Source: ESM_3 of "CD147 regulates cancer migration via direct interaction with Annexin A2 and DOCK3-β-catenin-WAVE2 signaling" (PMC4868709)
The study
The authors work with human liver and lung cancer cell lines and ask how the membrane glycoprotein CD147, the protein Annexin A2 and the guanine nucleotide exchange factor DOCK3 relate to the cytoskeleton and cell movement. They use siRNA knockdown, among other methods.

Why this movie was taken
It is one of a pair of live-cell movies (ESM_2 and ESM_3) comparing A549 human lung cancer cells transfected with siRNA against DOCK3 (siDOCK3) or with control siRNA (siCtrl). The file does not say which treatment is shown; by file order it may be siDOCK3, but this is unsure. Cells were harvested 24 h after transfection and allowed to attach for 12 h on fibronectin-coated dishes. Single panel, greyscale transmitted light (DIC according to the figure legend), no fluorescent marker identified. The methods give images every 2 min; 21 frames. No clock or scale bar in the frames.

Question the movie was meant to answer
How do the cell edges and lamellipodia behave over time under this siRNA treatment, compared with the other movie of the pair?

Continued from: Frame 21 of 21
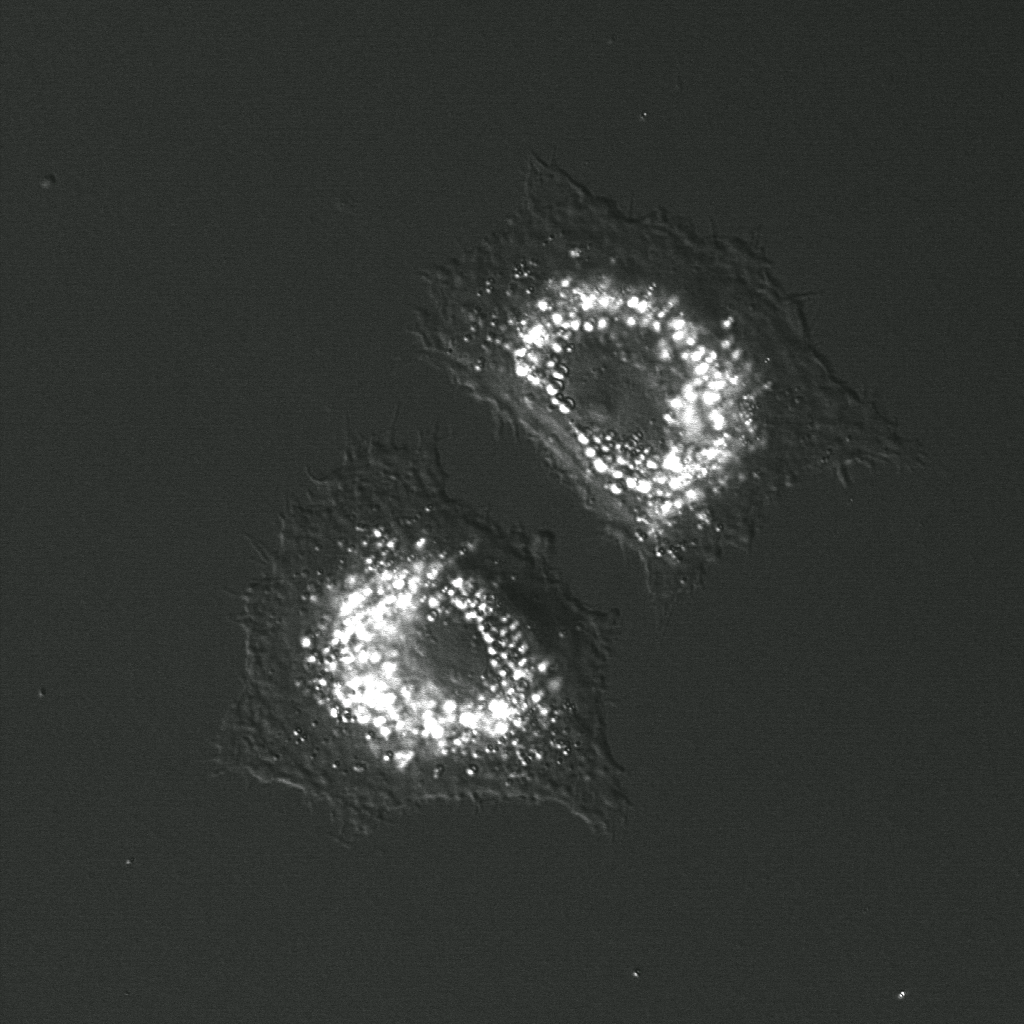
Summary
Two A549 cells spread on fibronectin spend about 40 minutes remodelling their edges without migrating. Actin assembly probably drives the protrusions, and actomyosin pulling on anchored corners probably keeps the edges between them straight or concave; neither actin, myosin nor adhesions are labelled. The cells extend fine processes during the first 6 minutes and withdraw many of them by 12 minutes. Between 12 and 18 minutes the shoulder of the lower cell's upper margin pushes out, recedes and pushes out again, the closest either cell comes to a lamellipodial advance, but it only recovers ground held at 6 minutes and most of it is lost by 20. The upper cell's lower corner keeps cycling: a spiky lobe at 24 minutes, forked strands at 30, a refilled wedge at 36 and partial retreat by 40. A thin strand beyond that corner keeps the same line through the first 24 minutes, even as the corner retracts and regrows. The lower cell's gap-facing edge forms a fold by 24 minutes that compacts into a knob, which still stands at the end. Both nuclei stay nearly in place, the gap stays open and most corners hold. Protrusion and retraction nearly balance, with about 4% of the spread area lost, part of which may be focus drift.

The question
The movie answers the question partly. It shows edge behaviour in these two cells: short-lived spikes and small lobes at established corners, one brief, oscillating advance of a broader margin (frames 7 to 10), and no lasting, dominant lamellipodium. Frames 1, 7, 13, 16 and 21 show the outlines largely kept while their fine processes change. The paired movie (ESM_2) also shows two cells, these touching each other, with similar edge turnover: about 2.8% of the spread area is gained every 2 minutes, against 2.4% here. There one cell extends a pointed corner that keeps its ground, and total area rises by about 2%; no patch of comparable sustained gain appears here. That difference would fit weaker Rac-driven protrusion in this movie if it is the siDOCK3 one. But the siRNA is not identified in either file, each movie shows two cells, the cells differ in contact and shape, and focus drifts in this one, so DOCK3 cannot be credited.

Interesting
The lower cell's knob lasts at least 16 minutes (frames 13 to 21), longer than a typical bleb, and rises at a corner that already carried a smaller bump in the opening minutes. It could be a stalled ruffle, a trapped fold or a stabilised bulge. Its persistence is fairly certain, its identity is not. Imaging membrane and F-actin markers in three dimensions, with and without blebbistatin, could distinguish these.

The upper cell's lower corner repeatedly retracts and regrows along nearly the same line, first over a strand that lasts through frames 1 to 13 and later along strands left by its own protrusion (frames 16 to 19), suggesting that surviving adhesions guide the next one. Confidence is moderate. Paxillin and LifeAct imaging could show whether adhesions outlast retraction, and local laser cutting of the strands could test whether they are needed.

Refractile granules become sparser in the outer cytoplasm of both cells, mostly between frames 10 and 16, and do not clearly recover. This could mean net inward transport, but confidence is low because the focus drifts over the same period. Lipid-droplet and lamellar-body dyes, z-stacks and dynein inhibition would identify the granules and test transport.

